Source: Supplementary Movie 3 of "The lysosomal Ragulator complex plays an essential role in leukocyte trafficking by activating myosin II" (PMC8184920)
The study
The authors work on mouse dendritic cells (DCs) grown from bone marrow, and on other leukocytes, and test what Lamtor1, a protein of the lysosomal Ragulator complex, does in cell migration. DCs lacking Lamtor1 come from mice in which the gene is deleted with CD11c-Cre.

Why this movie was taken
It is one of a pair of 2D chemotaxis films; this one shows Lamtor1–/– DCs and Supplementary Movie 2 shows wild-type DCs. Cells are in an EZ-TAXIScan chamber (slit size 5 µm), in which two compartments are joined by a microchannel: one holds the DCs, the other the chemokine CCL19 (5 µg/ml). In the first frame most cells are in the lower part of the view; the paper does not say which side holds CCL19. The methods call the images phase contrast; there is no fluorescent marker. Single panel. The movie description gives 1-min intervals, but the methods give 30 s for this chamber, so the interval is unsure. No clock or scale bar is seen in the first and last frames.

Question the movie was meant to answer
How do DCs without Lamtor1 move in a 2D channel when CCL19 is supplied from one side, in direction and speed?

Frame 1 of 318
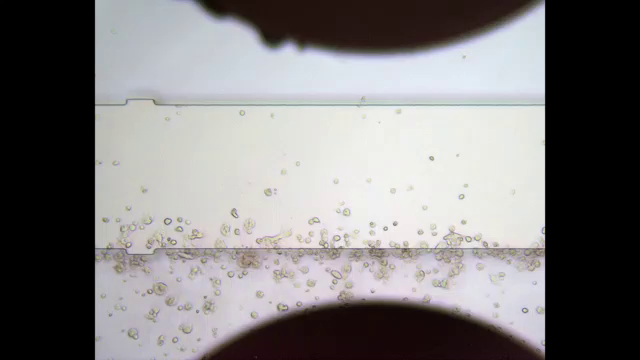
These are dendritic cells (DCs) that have lost Lamtor1, a subunit of the Ragulator complex, which sits on late endosomes and lysosomes and helps recruit mTORC1 and MAPK signalling there. In normal mature DCs, CCL19 binds CCR7, whose Gi signalling biases actin assembly toward the chemokine source. Myosin II contraction pulls in the rear, so the cell polarises and travels up the gradient. The experiment asks whether DCs still orient and advance without Lamtor1. A defect in sensing should cost direction, whereas a defect in the motor machinery should cost speed or rear retraction.

Most cells are still crowded along the entrance to the 5 µm channel or lie in the compartment behind it. CCL19 is therefore probably supplied from the opposite compartment, where almost no cells are seen. Most cells are rounded, with no clear front or rear, but a few just inside the channel are elongated or broadly spread, and one is drawn out almost parallel to the entrance. The population has therefore not adopted a shared orientation. Scattered round cells already lie deeper in the channel; they may have been carried there during loading, and one frame cannot show whether any cell is migrating.

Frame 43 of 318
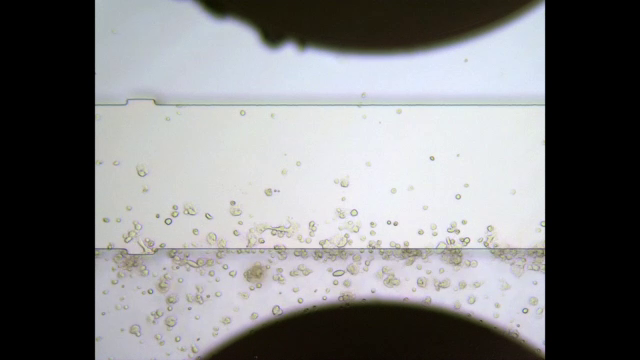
A minority of the Lamtor1-deficient DCs can crawl into the channel, but the population has barely advanced. One cell at the leading edge moves steadily away from the entrance, covering about a fifth of the channel length, and another near the notch goes further, roughly a third. At least two spread cells follow on the same heading, one gaining about a fifth and the other about a twelfth. Isolated round cells deep in the channel keep their positions, so bulk flow is unlikely to be carrying the movers, and this fits the earlier idea that those deep cells arrived during loading. The movers' heading supports CCL19 lying opposite, although cells leaving a crowd would also go that way.

A large spread cell near the entrance remodels vigorously while gaining only about a fifteenth of the channel. It contracts, broadens, then stretches sideways into two wide ends joined by a thin strand. Actin-driven protrusion is therefore probably working, while opposing ends compete or a rear fails to retract, consistent with weak myosin II contraction. Two attached cells pulling apart could look the same.

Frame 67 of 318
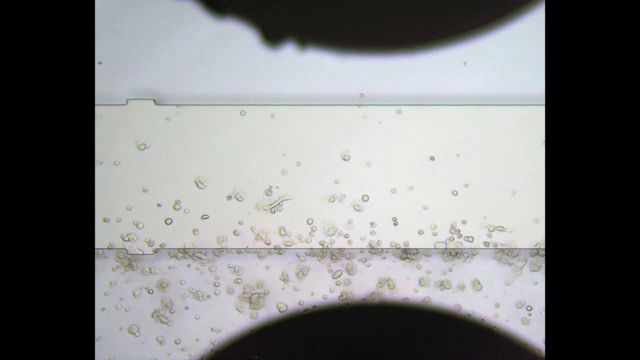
More Lamtor1-deficient DCs are now advancing, and on a shared heading, so the directional response is at least partly intact. The two leaders and a third cell behind them each gain nearly a fifth of the channel length, while nearby round cells stay in place, which again argues against flow. The leaders carry thin ruffled veils facing the far compartment with a compact body behind. This is the polarity expected if CCR7 signalling focuses actin assembly up a CCL19 gradient, though neither signal is seen here. Most cells remain at or behind the entrance.

The sideways-stretched cell changes my earlier reading. Its attached end separates and stays behind as a spread cell, which favours two adhering cells pulling apart over one cell with competing ends. The remaining cell now gains ground while still lying obliquely, with small round cells beside it, and later draws in its long trailing extension. Its rear can therefore retract, probably through myosin II, which weakens the case for failed contraction. These leaders are not slow: if the channel is 260 µm long, as described for this chamber type [PMC5374612], they cover almost 6 µm between successive images, against a median near 4 µm for cells crossing the middle of the matched wild-type channel.

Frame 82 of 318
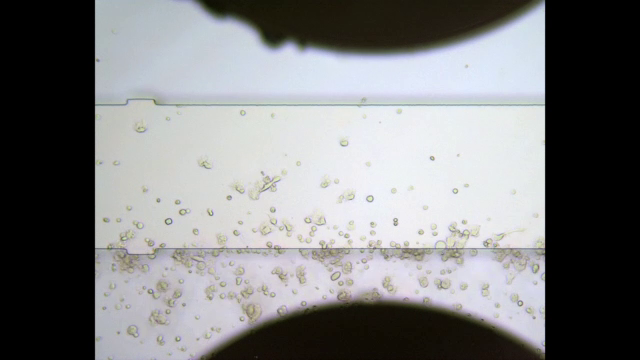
The leading Lamtor1-deficient DCs keep heading for the far compartment, so their polarity is persistent and not a brief push out of the crowd. The two leaders and the cell behind them gain roughly a tenth to a seventh of the channel length, about the same pace per frame as before. Several followers gain less, and most cells remain at or behind the entrance. A few more spread cells now move in, one with thin veils facing forward, so recruitment continues slowly.

The oblique cell also gains ground, though its long axis lies across its direction of travel. It opens a broad veil at one end, then shortens and becomes irregular, so actin protrusion is still active but not well aligned with its path. The small round cells beside it travel with it, probably stuck to its surface, while most isolated round cells stay put. Near the entrance another cell draws out a long thin strand without clear advance; slow rear release or a tethered process could both explain this.

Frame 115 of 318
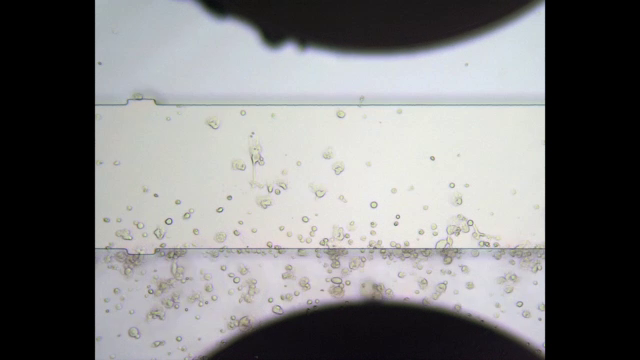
The Lamtor1-deficient DCs that have entered the channel hold their heading to its end, so they can still polarise and steer over the whole distance. The leader near the notch crosses into the far compartment. The second leader nears that edge and becomes more compact. These two and several followers each gain about a fifth of the channel length, and the cell behind the leaders gains more than a quarter, with little change in pace per frame. Isolated round cells mostly stay put, while most of the population remains at or behind the entrance.

The oblique cell turns its long axis along its path, but its entrance-side end stays attached and is drawn into a thin tail. The tail's tip later moves forward, yet the strand persists. This partly revives the idea of weak rear contraction: in other work, lysosomal calcium release through TRPML1 activates myosin II at the DC rear. Strong local adhesion, or a tether to another cell, could also explain one such tail.

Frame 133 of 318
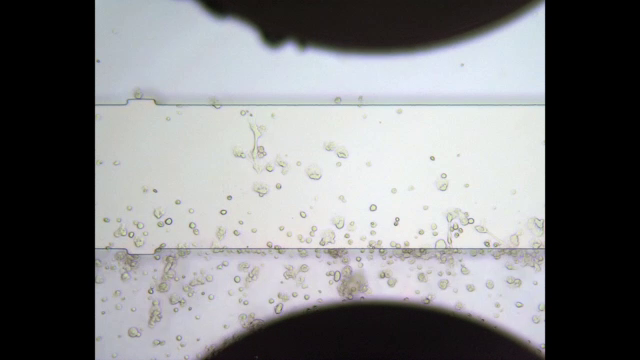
The Lamtor1-deficient DCs keep climbing the channel, and entry from the crowd continues. Two more cells reach the far end: a compact one crosses, while a broader one ends up straddling the edge. The cell that crossed earlier barely moves beyond it, probably because the gradient flattens there or the 5 µm confinement is lost. Most mid-channel followers gain about a tenth to a seventh of the channel length, so pace per frame is little changed, with broad bodies and thin veils still turning over. New spread cells emerge at the entrance, though many remain behind it, some in a large clump that probably holds them by cell–cell adhesion.

The tailed cell draws its rear end forward by about a tenth of the channel while its front advances similarly, and its thin strand gives way to a thicker bridge. Its rear therefore moves, though without clear shortening of the cell; this weakens my idea of failed rear contraction and favours slow detachment from a local adhesion or tether. Another cell near the entrance trails a similar long strand, so slow rear release remains possible.

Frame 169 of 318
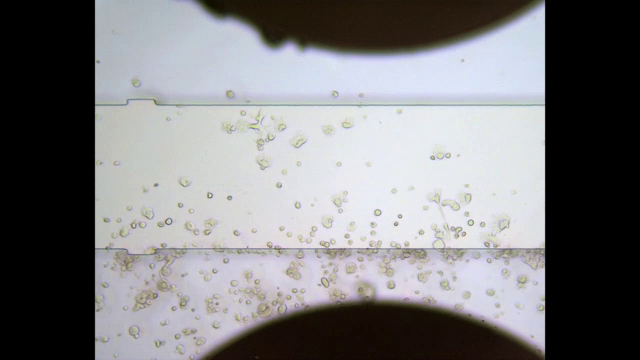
The mid-channel Lamtor1-deficient DCs keep converting polarity into net travel: most followers gain about a fifth of the channel, so pace per frame is little changed. Steering is less uniform near the entrance, where one spread cell crawls sideways without advancing. The cell that straddled the far edge crosses and rounds up, and those already across barely move. This again fits a lost gradient or lost confinement.

The tailed cell's rear closes up quickly on its front early on, while the front gains less than a tenth of the channel. It then becomes branched beside a pale spread cell, as if several protrusions compete. A large rear contraction is possible, probably through myosin II, which would argue against a general failure. However, the rear part is itself broad and spread while only a narrow bridge joins it to the front, so it could instead be a second, linked cell crawling up.

Near the entrance, one strand-bearing cell frees itself and advances. Another moves forward while its strand lengthens back toward a spread cell at the entrance, so a local tether looks likelier there, although slow rear release remains possible.

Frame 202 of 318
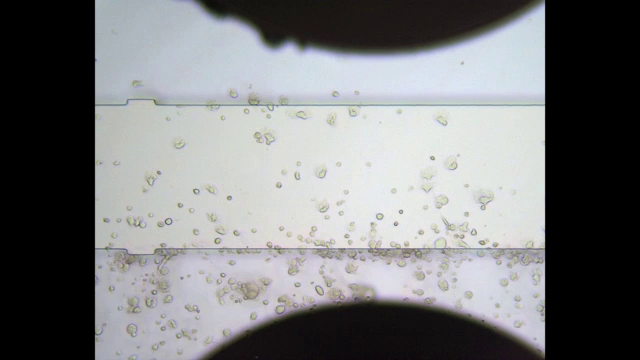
The Lamtor1-deficient DCs keep turning polarity into net travel, and arrivals at the far compartment now rise. Many followers gain a fifth to a quarter of the channel, so pace per frame is unchanged or slightly higher, and a new spread cell emerges from the entrance. Two cells nearing the exit gain less than a tenth, perhaps because CCR7 is saturated or desensitised at high CCL19. One small compact cell gains about a fifth while most round neighbours stay put, so it is probably crawling and not drifting.

The branched cell first stretches along the far edge, then appears to cross and become compact. Its competing protrusions therefore resolve, which again argues against a general failure of contraction. The tethered cell advances as its long strand disappears, leaving a short pointed piece by the spread cells near the entrance; rupture or late rear release could explain this. Near the entrance, one of two touching spread cells pulls ahead while the other hardly advances, so responsiveness remains uneven.

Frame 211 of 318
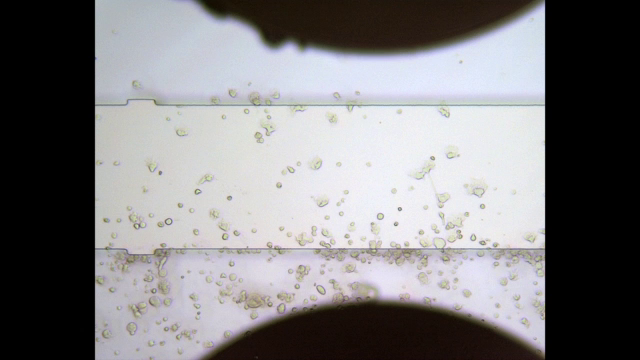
The Lamtor1-deficient DCs still turn polarity into travel toward the far compartment. Many mid-channel cells gain about a twentieth to a tenth of the channel in this short interval, so pace per frame is similar or slightly higher, while most round neighbours stay put. One advancing cell leaves behind two round cells it had been touching. At the exit, one cell finishes crossing and another now straddles the edge. A third hardly moves, yet others close by still advance, which weakens general CCR7 desensitisation as the explanation for slowing there.

Two spread DCs come together into an oblique, elongated pair and move ahead, while a thin strand lengthens to a compact cell behind that barely advances. This could be a tether between cells or a rear that releases slowly. The pointed piece near the entrance shortens into a small drop-shaped body with a tail, so it recoils or contracts and may be a small cell or a fragment. In the loading compartment, the large clump shifts away from the channel while nearby cells stay, so even connected cells there do not share the forward heading.

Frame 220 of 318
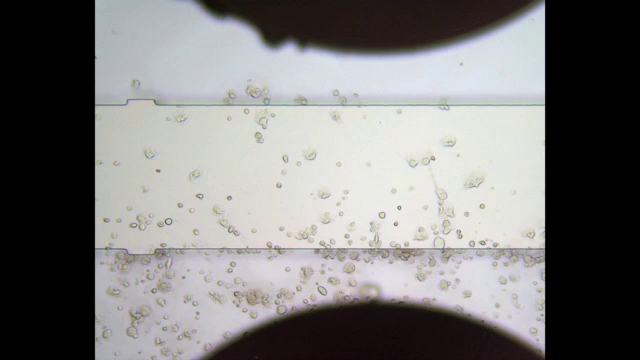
The Lamtor1-deficient DCs keep their forward polarity: many mid-channel followers gain about a twentieth to a tenth of the channel, as in the last interval of the same length. One gains little and slides mostly sideways, so steering still varies between cells. At the exit, two more cells cross and another reaches the edge. Beyond it, one crossed cell crawls sideways along the edge until it meets a neighbour, and another also closes on neighbouring cells. These cells are therefore not all stalled, as I implied earlier; some stay motile without a forward heading, which fits a flattened gradient better than motor failure.

The oblique pair separates, and both cells advance. Only one stays joined by the strand to the compact cell behind, which gains little; a tether and a slowly releasing rear both remain possible. Near the entrance, a spread cell is also linked backward by a thin strand, in which a narrow spindle-shaped body appears, perhaps a small cell or gathered membrane. In the matched wild-type film, sampled through its length, I find touching chains of cells and short tails but no comparable long strand. Its channel is less crowded, however, so Lamtor1 loss and more frequent cell contact could both explain the strands here.

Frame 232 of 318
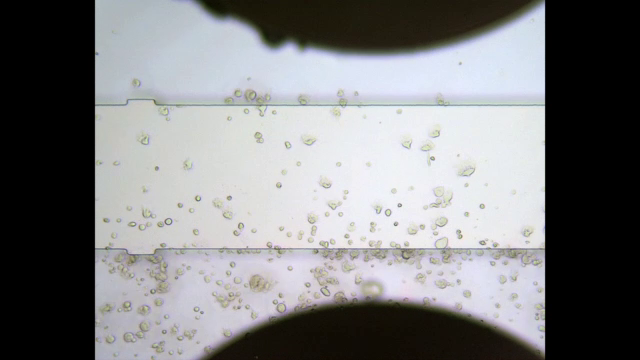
The Lamtor1-deficient DCs can let go at the rear as well as push at the front. Near the entrance, the spread cell linked backward by a strand breaks free, and its spindle-shaped part follows the forward veil and shortens into a compact tail. That part was probably the cell's own rear, not a separate small cell as I suggested. Further in, the long strand detaches from the compact cell and shrinks to a stub behind the advancing cell. The compact cell barely moves, so the strand was not towing it effectively. Actomyosin contraction could explain both, though passive recoil would suffice for the strand.

Most mid-channel followers gain about a fifteenth to a seventh of the channel, so pace per frame is little changed. Two near the exit move as much sideways as forward or more, so steering remains uneven. One cell reaches and straddles the edge, and the earlier straddler crosses.

In the loading compartment the large clump now shifts toward the channel, reversing its earlier move, so its motion alone says little about chemotaxis.

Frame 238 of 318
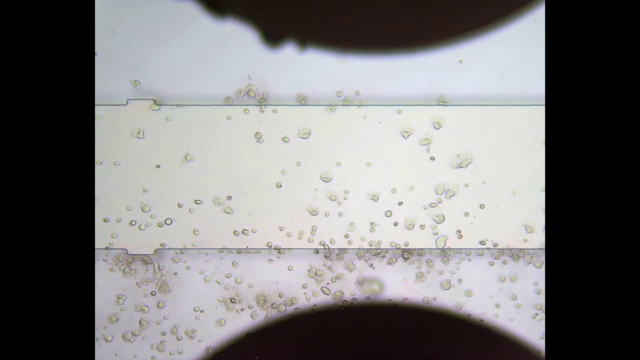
The Lamtor1-deficient DCs keep translating their polarity into forward travel. Most mid-channel followers gain about a twenty-seventh to a fifteenth of the channel, and one compact cell gains about a twelfth. Allowing for the shorter interval, pace per frame is little changed, though each image is held for three frames, so only two real steps are seen. Most round neighbours stay put.

Steering is still uneven. Near the notch, one cell moves about as far sideways as forward, and another slides mostly sideways to the exit corner, where it now straddles the edge. At the entrance, a large spread cell reshapes but hardly gains ground, so protrusion there is not coupled to net travel. Mid-channel, two touching spread cells draw apart and each advances slightly, showing that their contact is reversible.

In the loading compartment, the large clump moves back away from the channel and looks looser. Its second reversal fits drift or internal tugging better than chemotaxis.

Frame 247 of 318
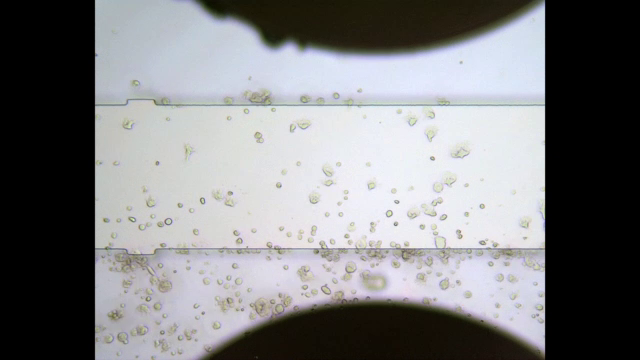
The Lamtor1-deficient DCs keep converting polarity into travel toward the far compartment. Mid-channel followers gain about a twenty-fifth to a tenth of the channel, so pace per frame is little changed, while isolated round cells mostly stay put. A pale spread cell emerges among the crowded cells at the entrance, so recruitment continues. The large spread cell nearby changes outline but again gains no ground, which probably means its protrusions are not matched by detachment or traction.

Both cells straddling the far edge cross, then round up beside it. Beyond the exit, several separate cells draw together into a tighter cluster. Homotypic adhesion could hold them, and this fits local motility continuing after the forward cue is lost.

One advancing cell spreads a broad veil among small round cells. A round neighbour shifts forward and sideways early on, then stays while the spread cell moves away, so it was probably pushed or briefly carried. Small displacements of round cells therefore need not mean crawling.

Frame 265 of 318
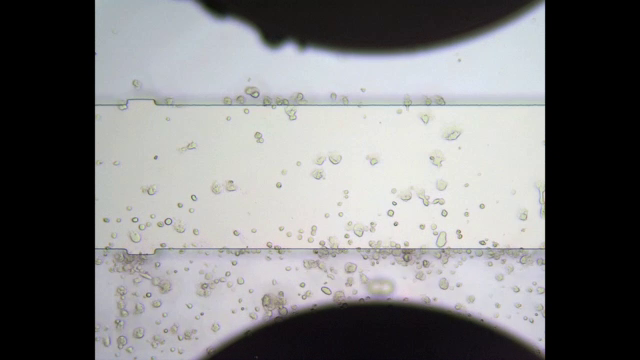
The Lamtor1-deficient DCs sustain both entry and forward travel. Three spread cells, two beside the notch and the pale one further along, pull clear of the crowded entrance. Many mid-channel followers gain about a twelfth to a sixth of the channel, so pace per frame is little changed. Three leaders reach or cross the exit. The large spread cell at the entrance still gains almost no ground.

Speed and steering vary even between neighbours. In one touching pair the rear cell draws level, while its partner veers sideways; in another, one cell advances as the other rounds up and stays. The elongated cell nearer the notch swings from lengthwise to oblique with little gain, so its polarity is probably reorienting. A round cell moves ahead of a spread neighbour while touching it, which again suggests pushing.

Beyond the exit, the tight cluster disperses into a row along the edge, so the adhesion I proposed there is only transient, and these cells remain motile.

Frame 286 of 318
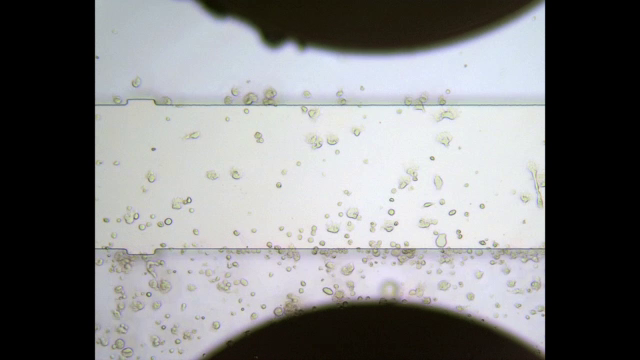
The Lamtor1-deficient DCs still enter, climb the channel and leave it, so neither entry nor forward motility fades late in the film. Several spread cells pull clear of the entrance crowd. Most mid-channel followers gain about a thirteenth to a fifth of the channel, so pace per frame is little changed. At the far end, the cell at the edge beside the notch crosses and rounds up, and another comes to straddle the edge. The large spread cell at the entrance still gains no ground.

Speed differs between neighbours: a trailing cell gains about a fifth and catches a pair that gains about a seventh, then joins one of them. Intrinsic variation explains this, though local attraction is possible. Just short of the exit, one cell slides sideways by about an eighth of the channel length without crossing, so steering there remains uneven.

Several advancing cells leave small pale bodies behind, which then stay put. These may be small cells they had covered or membrane shed at the rear. At the channel's side, a cell is drawn out between two wide ends by a thin strand; slow rear release or a tether both remain possible.

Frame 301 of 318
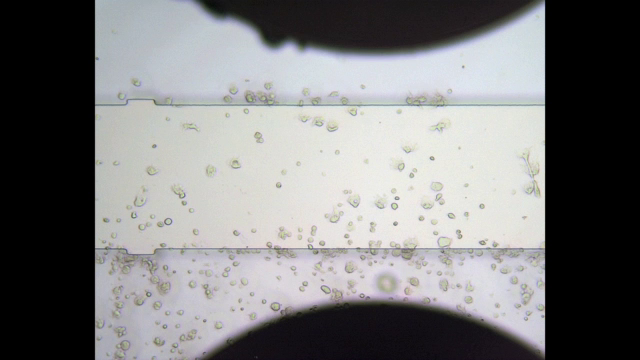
The Lamtor1-deficient DCs keep recruiting and advancing: two more spread cells emerge at the entrance, and at least three cells complete their crossing at the exit. Most veil-bearing followers gain about a fourteenth to a sixth of the channel, so pace per frame is little changed. Two touching groups mid-channel come apart as their members advance, so these contacts slow the cells little, if at all.

Shape and travel separate clearly here. The large smooth-edged cell at the entrance widens without gaining ground, and another smooth, pale cell mid-channel loses its elongation, becomes angular and slips slightly back. Both lack a visible forward veil, so they probably lack a stable actin front; poor health is also possible. One spread cell leaves a dark round neighbour behind. Another passes a spindle-shaped cell, which tilts and shifts sideways, probably pushed.

At the channel's side, both ends of the strand-linked structure move forward by roughly a twelfth. A third, veiled body lies beside the middle of the strand, and behind it the strand thins almost to a break, leaving the rear end as a pointed spindle. A chain of linked moving cells now fits better than one stretched cell with an anchored rear.

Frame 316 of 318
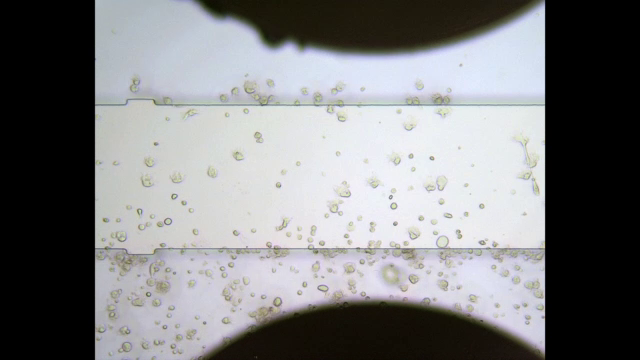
Near the end of the film the Lamtor1-deficient DCs still enter, advance and exit. A veiled cell pulls clear of the entrance crowd and another emerges beside the notch. Most followers gain about a sixteenth to a sixth of the channel, so pace per frame is little changed, while most round neighbours stay put. One follower near the notch stalls and another moves about as far sideways as forward. Direction is thus largely preserved but uneven; whether speed is reduced needs the wild-type film.

The large smooth cell at the entrance becomes nearly circular without advancing, probably through lost polarity or poor health. The smooth mid-channel cell lengthens and edges forward, so its earlier slip was not lasting.

At the channel's side, the strand's leading end gains about an eighth, and a spindle-shaped body separates behind, which favours several linked cells over one stretched cell. Beyond the exit, some cells now move away from the edge and one crawls sideways to join a neighbour, so motility persists there.

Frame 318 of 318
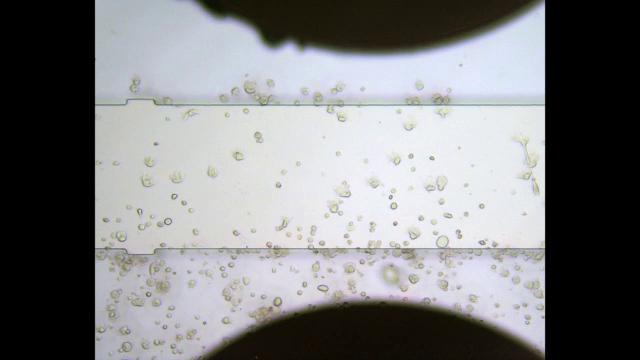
The Lamtor1-deficient DCs show no change here, because these frames repeat one held image; this is not evidence that migration has stopped.

The film therefore ends with the system still active. DCs without Lamtor1 can leave the crowd, form a forward veil and cross the channel on a mostly shared heading, which argues that sensing of the probable CCL19 gradient and actin-based polarity are at least partly intact. In the matched wild-type film, cells crossing mid-channel keep a similar heading and their pace overlaps with the pace here, so any slowing of the motile cells is mild in this pair of films. Several cells also shortened or released their rears, so contraction is not generally lost, although a slower or weaker rear remains possible. Many cells still lie at or behind the entrance, but poor health, immaturity or low CCR7 could hold them there as well as Lamtor1 loss. Wild-type cells also remain crowded behind their entrance, so the crowd alone does not show a defect in entry.

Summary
Dendritic cells crawl by extending an actin-driven veil at the front and detaching the rear, with CCR7 normally aligning this axis to CCL19. In other work, Ragulator at the leukocyte rear binds MPRIP and raises myosin light-chain phosphorylation [PMC12152492], so Lamtor1 loss is expected to weaken rear contraction. At frame 1, most Lamtor1-deficient DCs are rounded and crowded at or behind the channel entrance. Two leaders and a few followers have advanced by frame 43, and more cells share their heading by frame 67. The first crosses the far edge by frame 115, when others are mid-channel. Entry and crossing then continue: roughly ten cells lie beyond the edge at frame 220 and about twenty or slightly more at frame 318. Most isolated round cells stay put, which argues against flow. Movers keep a similar pace, and several release or shorten their rears (frames 67, 232). Beyond the exit, cells gain little ground forward, but some crawl sideways, cluster and disperse (frames 220–316). Each image is held for three frames, giving 106 time points, so the film spans about 53 min at 30-s intervals or 106 min at 1-min intervals.

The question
Direction is fairly clear: Lamtor1-deficient DCs that move travel mostly toward the opposite compartment (frames 67–316), although some slide sideways, stall or reorient (220, 232, 265). Tracked mid-channel movers head a median of 13° from the channel's axis, against 14° in the matched wild-type film. The source of CCL19 is inferred, and there is no gradient-free control, so spreading from the crowd could contribute.

Speed is similar or slightly lower. Taking the channel as 260 µm long [PMC5374612], mid-channel movers advance a median of 3.4 µm per image (middle half 2.6–5.1), against 4.2 (3.6–4.6) in wild type, with 45 track pieces each. That is µm/min at 1-min intervals, and twice as much per minute at 30 s. The ranges overlap and do not differ reliably (p = 0.4), the pieces are not all independent, and there is one film per genotype, so a modest defect is neither shown nor excluded. Pace is more variable without Lamtor1. Many cells in both films never enter; the two starting crowds differ, so this pair does not settle whether entry is reduced.

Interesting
First, veiled cells advance beside round or smooth cells that do not (frames 265, 301, 318). These could differ in maturity, health, CCR7 level or completeness of gene deletion. The difference is clear and its cause is unknown. Viability dye, CCR7 and Lamtor1 staining after tracking would separate these possibilities.

Second, crossed cells collect beside the exit but keep moving locally (220–316). Many wild-type cells also stop near their exit, so collecting there is probably not due to Lamtor1 loss. Loss of the gradient or of confinement could explain it, as could CCR7 desensitisation. A fluorescent tracer would map the gradient, and uniform CCL19 or a deeper slit would test the alternatives.

Third, long strands recur behind or between cells (115, 220, 301), and some detach or retract. They could be slowly released rears or cell–cell tethers; frames 232 and 316 suggest both occur. I found no comparable strand in sampled frames of the wild-type film, which would fit a rear that releases slowly without Lamtor1. Its channel holds fewer cells, though, so fewer contacts could also explain this. Mixed two-colour membrane labelling, myosin II imaging and counts at equal cell density would test it.

